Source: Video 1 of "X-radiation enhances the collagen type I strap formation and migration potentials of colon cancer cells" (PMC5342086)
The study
The authors culture human colon cancer cell lines on collagen type I, with or without a 5 Gy dose of X-rays, and test whether radiation affects how cells rearrange the collagen fibres and how they move.

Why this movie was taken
It is the sham-treated (not irradiated) condition for HCT116 p53+/+ cells, which have wild-type p53. Single cells were seeded on top of a collagen type I gel and filming started about 30 min later. Single-panel phase-contrast, 10X/0.25 NA objective, 37°C and 5% CO2; no fluorescent marker. Images were taken every 120 s for 15 h; this file has only 36 frames, so it is probably subsampled, and its exact frame interval is not stated. No clock or scale bar is visible in the frames shown.

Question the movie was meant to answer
How do non-irradiated cells behave and move on collagen over 15 h, and does the collagen around them change?

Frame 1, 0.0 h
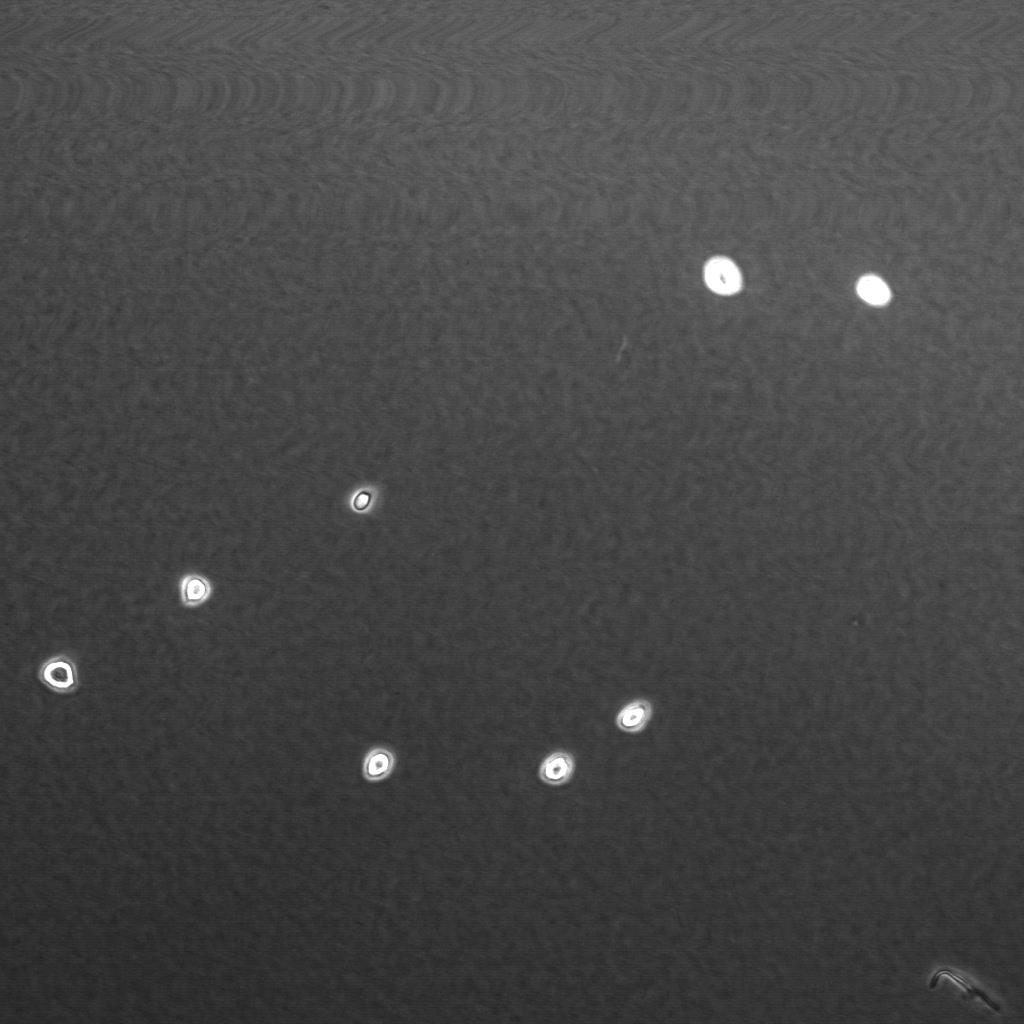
Single HCT116 colon carcinoma cells have been set down on a collagen type I gel, a fibrous matrix like that of the tissue a tumour invades. Epithelial cells generally grip such fibres through integrins, chiefly α2β1. Actin polymerisation then pushes out protrusions, while myosin II pulls on the adhesions. That pull can move the cell, or drag and align the fibres if they yield. These cells carry wild-type p53 and, if the file is matched correctly, received no X-rays. They therefore give the baseline for motility and matrix remodelling against which a 5 Gy dose would be judged.

About 30 min after seeding, the cells are probably at the start of adhesion, although one frame cannot show which of them are attached. All eight are separate and rounded to slightly oval, and their strong phase halos show thick bodies that have not flattened. None has a resolvable lamella or protrusion, so cortical tension probably still outweighs spreading; fine filopodia could be missed at 10X. The two brightest cells may sit higher on the gel, since focus also affects the halo. The collagen between cells looks uniform, with no fibre tracts radiating from or linking them. Single fibrils are too thin to resolve here, so only bundled or strongly aligned collagen would be expected to show.

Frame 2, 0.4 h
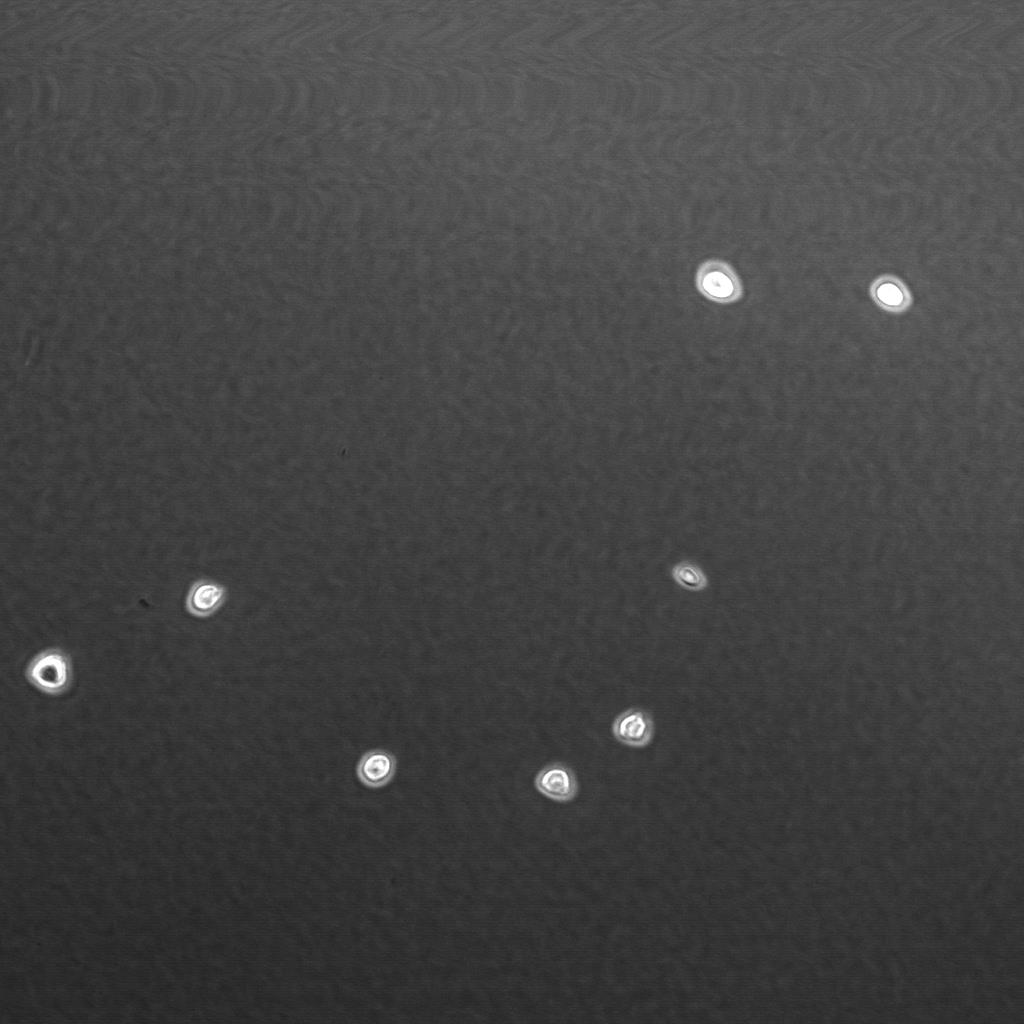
Seven of the eight cells remain near their places on the collagen and are probably beginning to spread, but they have hardly crawled. The faint texture of the gel itself has shifted by about a fifth of a body width, as one sheet, and most of the cells were carried with it. Relative to the gel, four cells move by about a tenth of a body width, two by about 0.3 and the right-hand upper cell by just under half. Early crawling, or rocking on a few weak adhesions, would explain these remainders.

Several cells, especially the lower pair of neighbours, have gone from smooth ovals to broader, more angular outlines with a less glaring, textured centre. That fits new integrin adhesions and cortical actin remodelling starting to flatten the body. However, all seven footprints grow by a similar 13 to 19%, except the leftmost at 27%, so a focus change probably adds to the wider rims. No extended lamella is visible yet.

The eighth, smallest cell is gone from its place, and a similar small body now lies many cell lengths away. If it is the same one, crawling could not plausibly carry it that far in this time, so it was probably loose and carried by fluid. The collagen still shows no visible tracts, so no remodelling is detectable.

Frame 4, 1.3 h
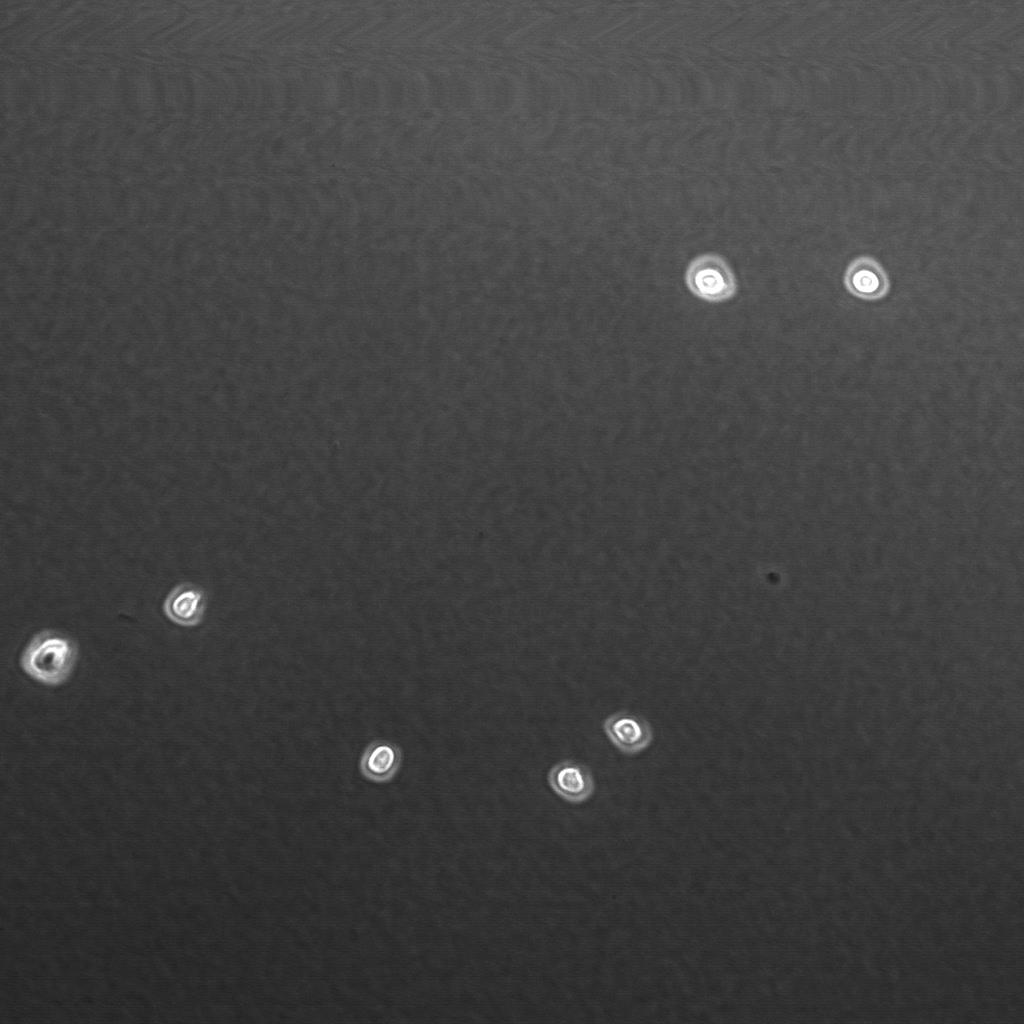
The seven larger cells are shifting individually over the collagen but remain compact, so traction is probably still weak and local. The right-hand cell of the upper pair travels about 0.6 of a body width toward its partner, mostly in the second half of the interval. The lower pair closes part of its gap, mainly because one cell moves. The gel itself now shifts far less than these cells, so this is real movement, but chance movement explains the approaches as well as any attraction does; no cells touch.

The leftmost cell is probably flattening: its footprint grows by about a third, while those of the other six grow by only 6 to 18%. In those six, wider concentric rims without lamellae could still come from a focus change.

The small body first shifts about two cell widths, then is replaced at almost the same spot by a small dark object. It has probably left focus or lost refractility, perhaps as a dying cell or fragment, but lysis is not visible. No collagen tracts appear.

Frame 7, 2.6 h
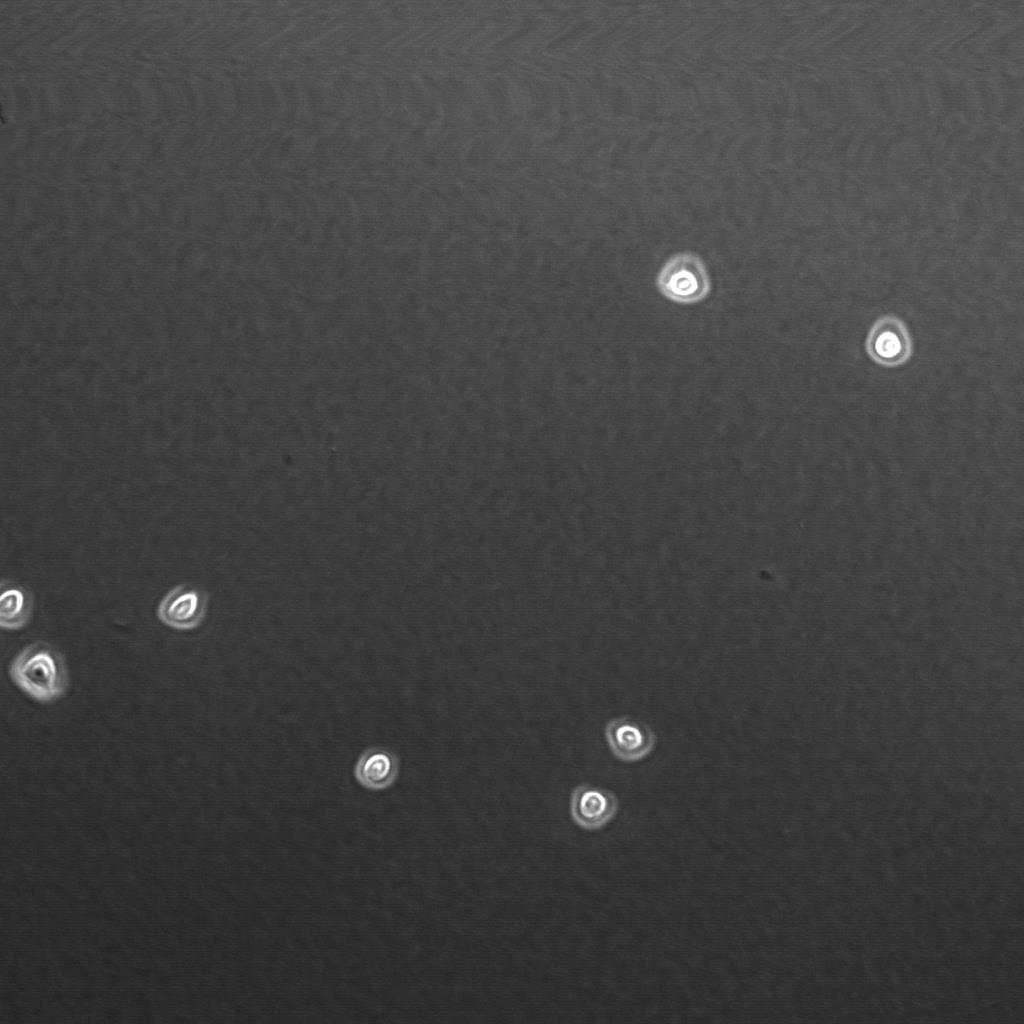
The HCT116 cells are now crawling more clearly, though each at its own pace. The right-hand cell of the upper pair moves about one and a half body widths, fastest before 2.1 h, then slows and turns sideways. Its partner first edges nearer, then heads the other way, so they end farther apart. In the lower pair one cell moves partly around the other without closing the gap. Sustained attraction within the pairs therefore looks less likely than independent, turning migration.

The upper cells have become teardrop-shaped or blunt-triangular, with the thick body set to one side of a broader rim. This suggests front-rear polarity, probably with actin pushing at one edge and myosin contracting elsewhere, but the broad side does not consistently face the direction of travel, so it could also be a retracting rear.

Another cell enters beside the leftmost cell without visible contact. The small dark object stays nearly fixed, consistent with settled debris. No collagen tracts appear, so these cells can move without remodelling visible at this resolution.

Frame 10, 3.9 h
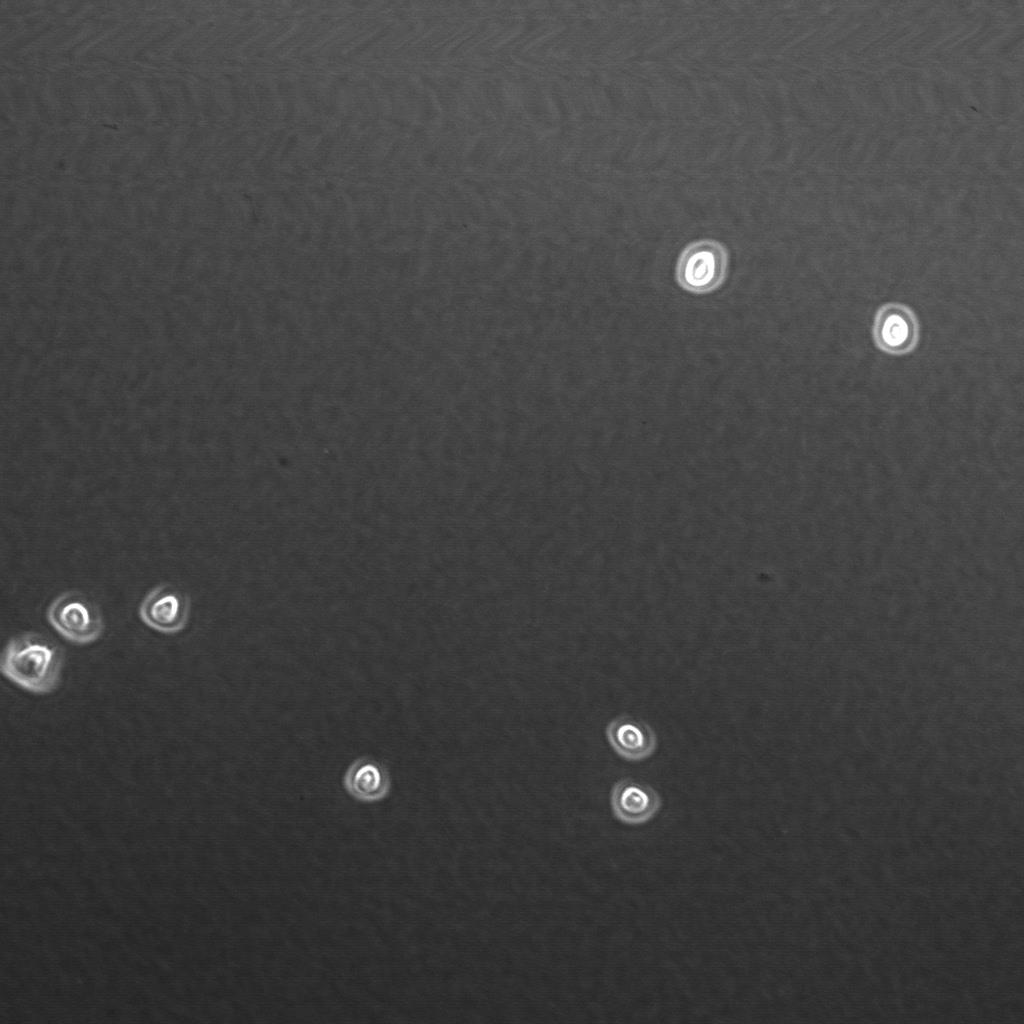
The HCT116 cells are now meeting neighbours without locking together. The newcomer crawls about 1.3 body widths past the leftmost cell; their phase rims abut by 3.0 h, then it slides on alongside, and the centres separate slightly while the rims stay close. HCT116 cells express E-cadherin [PMC6895046], but any junction here is probably immature or too weak to outweigh crawling traction. Halos hide whether membranes truly touch. The next cell along moves toward the newcomer by less than half a body width.

In the lower pair, only one cell moves, nearly a body width and mostly before 3.4 h, narrowing the gap; contact is still not visible. The settled dark object barely shifts, so this is cell movement.

The upper cells lose their teardrop outlines and become oval again, so the polarity I suggested was at best transient, as expected if cortical tension overrides weak protrusion. The leftmost cell instead looks broader, angular and less refractile, supporting flattening. No collagen tracts appear, even between close neighbours.

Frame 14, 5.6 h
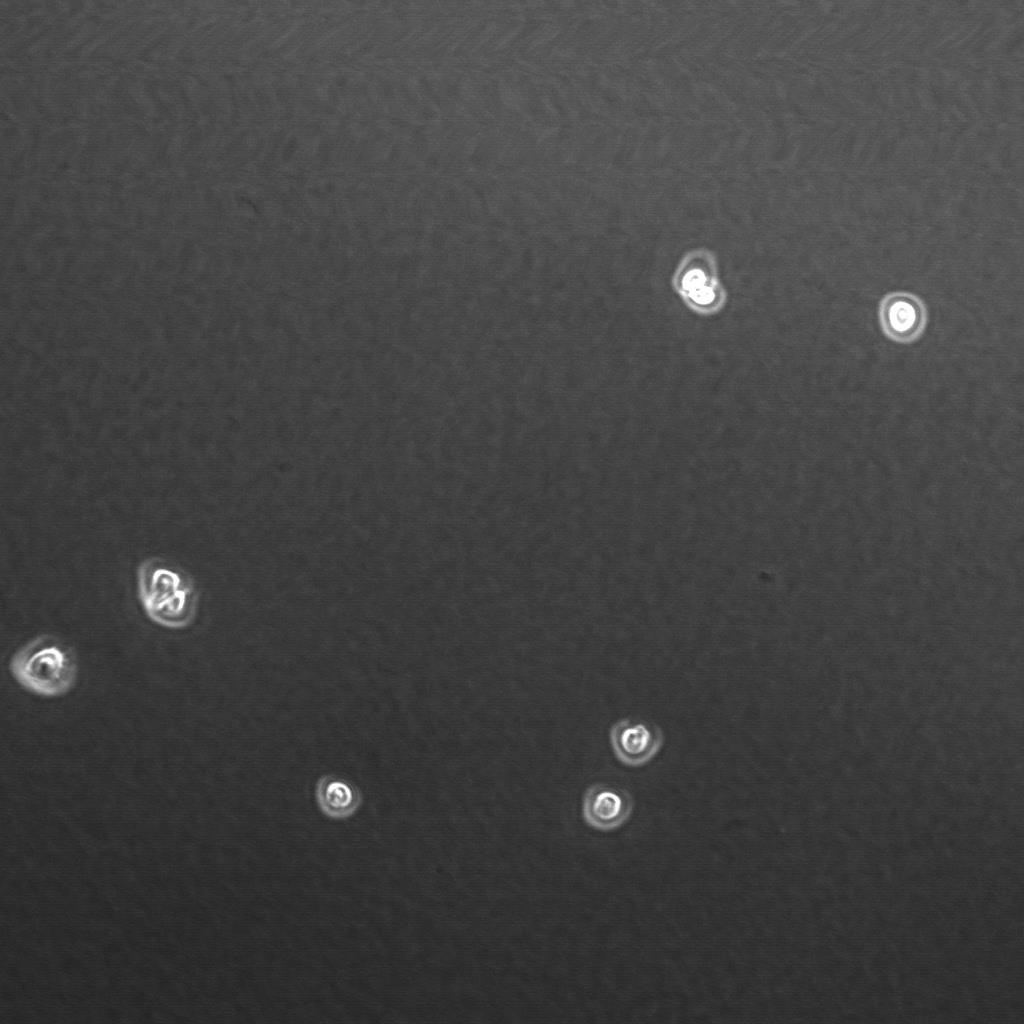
Two HCT116 cells now join into a doublet, while another has probably divided. The newcomer leaves the leftmost cell and crawls about a body width to its other neighbour, which barely moves. They meet by 4.7 h, press together, and between 5.1 and 5.6 h turn by about 45 to 50 degrees inside one compact outline, the newcomer probably swinging up over its partner. Unlike the earlier passing contact, this one has lasted about 0.9 h, so E-cadherin adhesion coupled to actomyosin may now hold them against their separate traction, although one cell could partly overlie the other.

The left-hand upper cell, still one bright body at 5.1 h, shows two at 5.6 h, with a notch on each side of the outline and a rim curving around each body. No other cell approached it, so cytokinesis is most likely; blebbing or fragmentation is less so.

In the lower pair one cell moves about 0.7 of a body width after 4.7 h, mostly around its neighbour, so the gap widens only slightly. That shows neither attraction nor departure. No collagen tracts appear; dark strands seen in single frames are passing debris.

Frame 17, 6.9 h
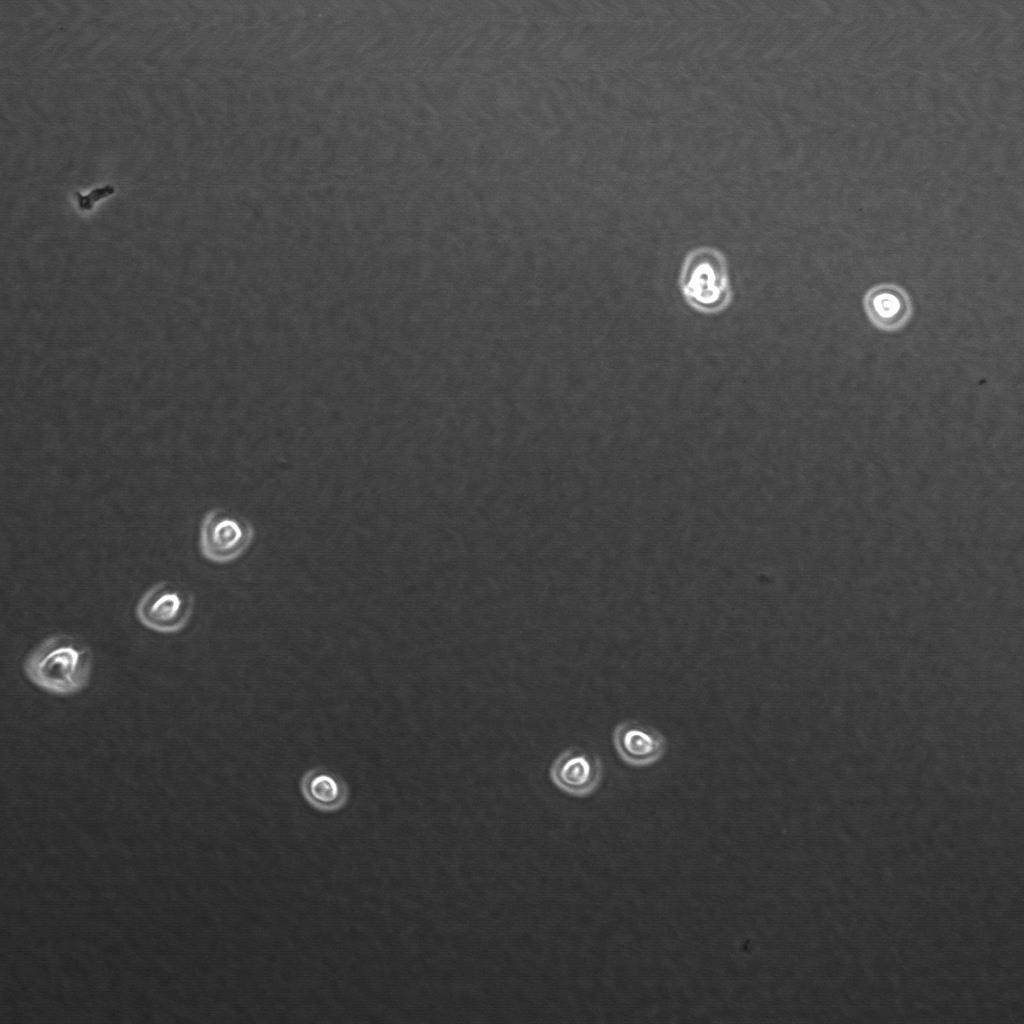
The doublet has come apart, so whatever held these two HCT116 cells together did not outlast their separate traction. They turn by about another 45 degrees and are still pressed against each other at 6.0 h, but their rims have parted by 6.4 h. One cell crawls roughly a body width onward from the contact, then slows, while the other stays nearly in place. The traveller is probably the newcomer, since it is the larger of the two, as the newcomer was before contact, and the other remains where the partner had been. The contact lasted about 1.3 h. A weak, reversible junction or simple overlap fits this better than firm E-cadherin adhesion, and contact-triggered repulsion is possible.

The left-hand upper cell keeps two bright bodies in one compact outline for more than an hour. The paired notches and the rim around each body persist in every frame, as expected of two daughters still pressed together after cytokinesis. Blebs would normally come and go within minutes, so they fit less well.

In the lower pair, one cell moves nearly a body width around its almost stationary neighbour, leaving the gap similar. The collagen still shows no tracts, even between the separating cells.

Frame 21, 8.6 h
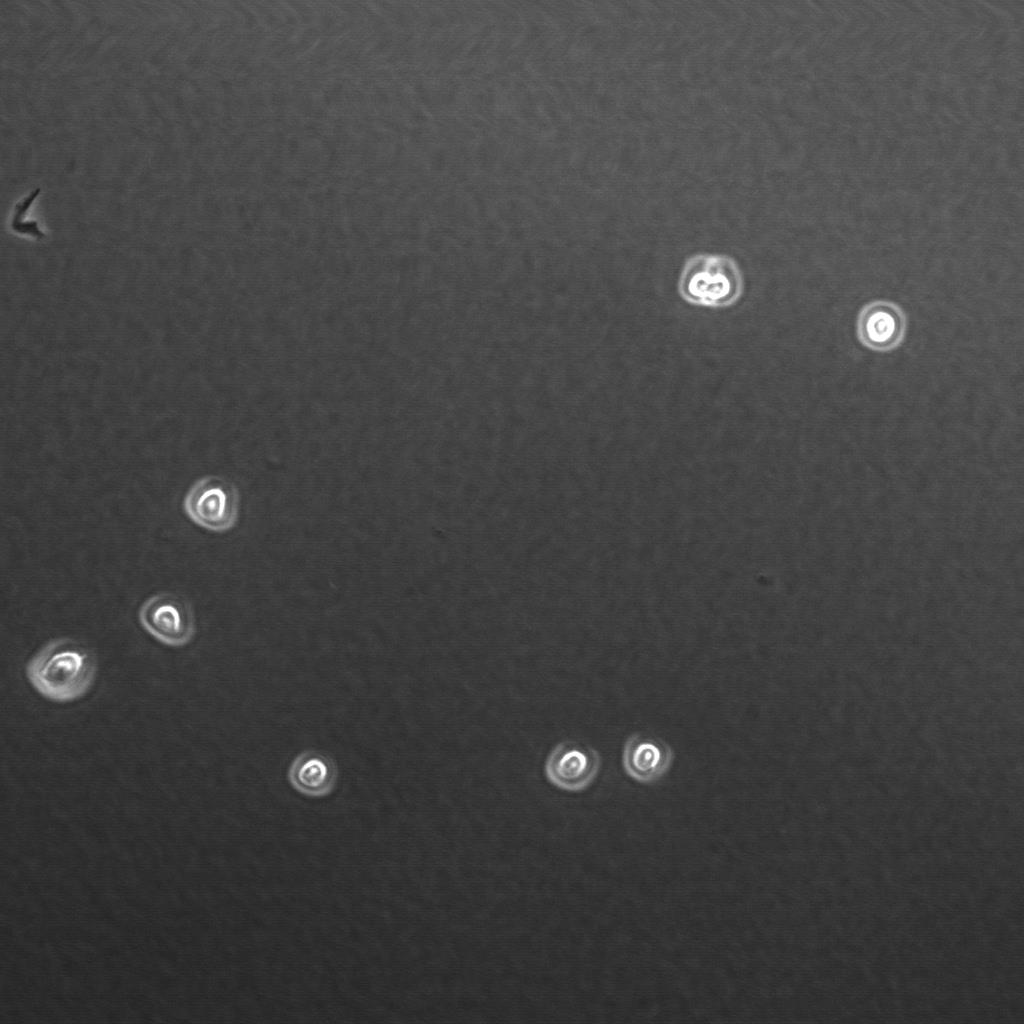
The left-hand upper HCT116 pair begins to turn as one unit, which supports two joined daughters. Two nearly equal bright bodies, separated by a notch in one shared outline, change from lengthwise to crosswise between 7.3 and 8.6 h. They turn by roughly a quarter turn clockwise, more than half of it before 7.7 h, while their centre hardly moves. Two daughters held together by E-cadherin or a remaining midbody bridge, and pulling on the collagen in different directions, would behave this way; the frames cannot show either link. A dying, lobed cell is not excluded, but nothing is shed.

The other cells mostly wander back and forth. The right-hand upper cell reverses repeatedly and ends less than half a body width from its start, so its traction lacks a lasting direction. The former doublet partners continue to separate, mainly because the probable newcomer crawls on by about 0.6 of a body width. The collagen still shows no tracts.

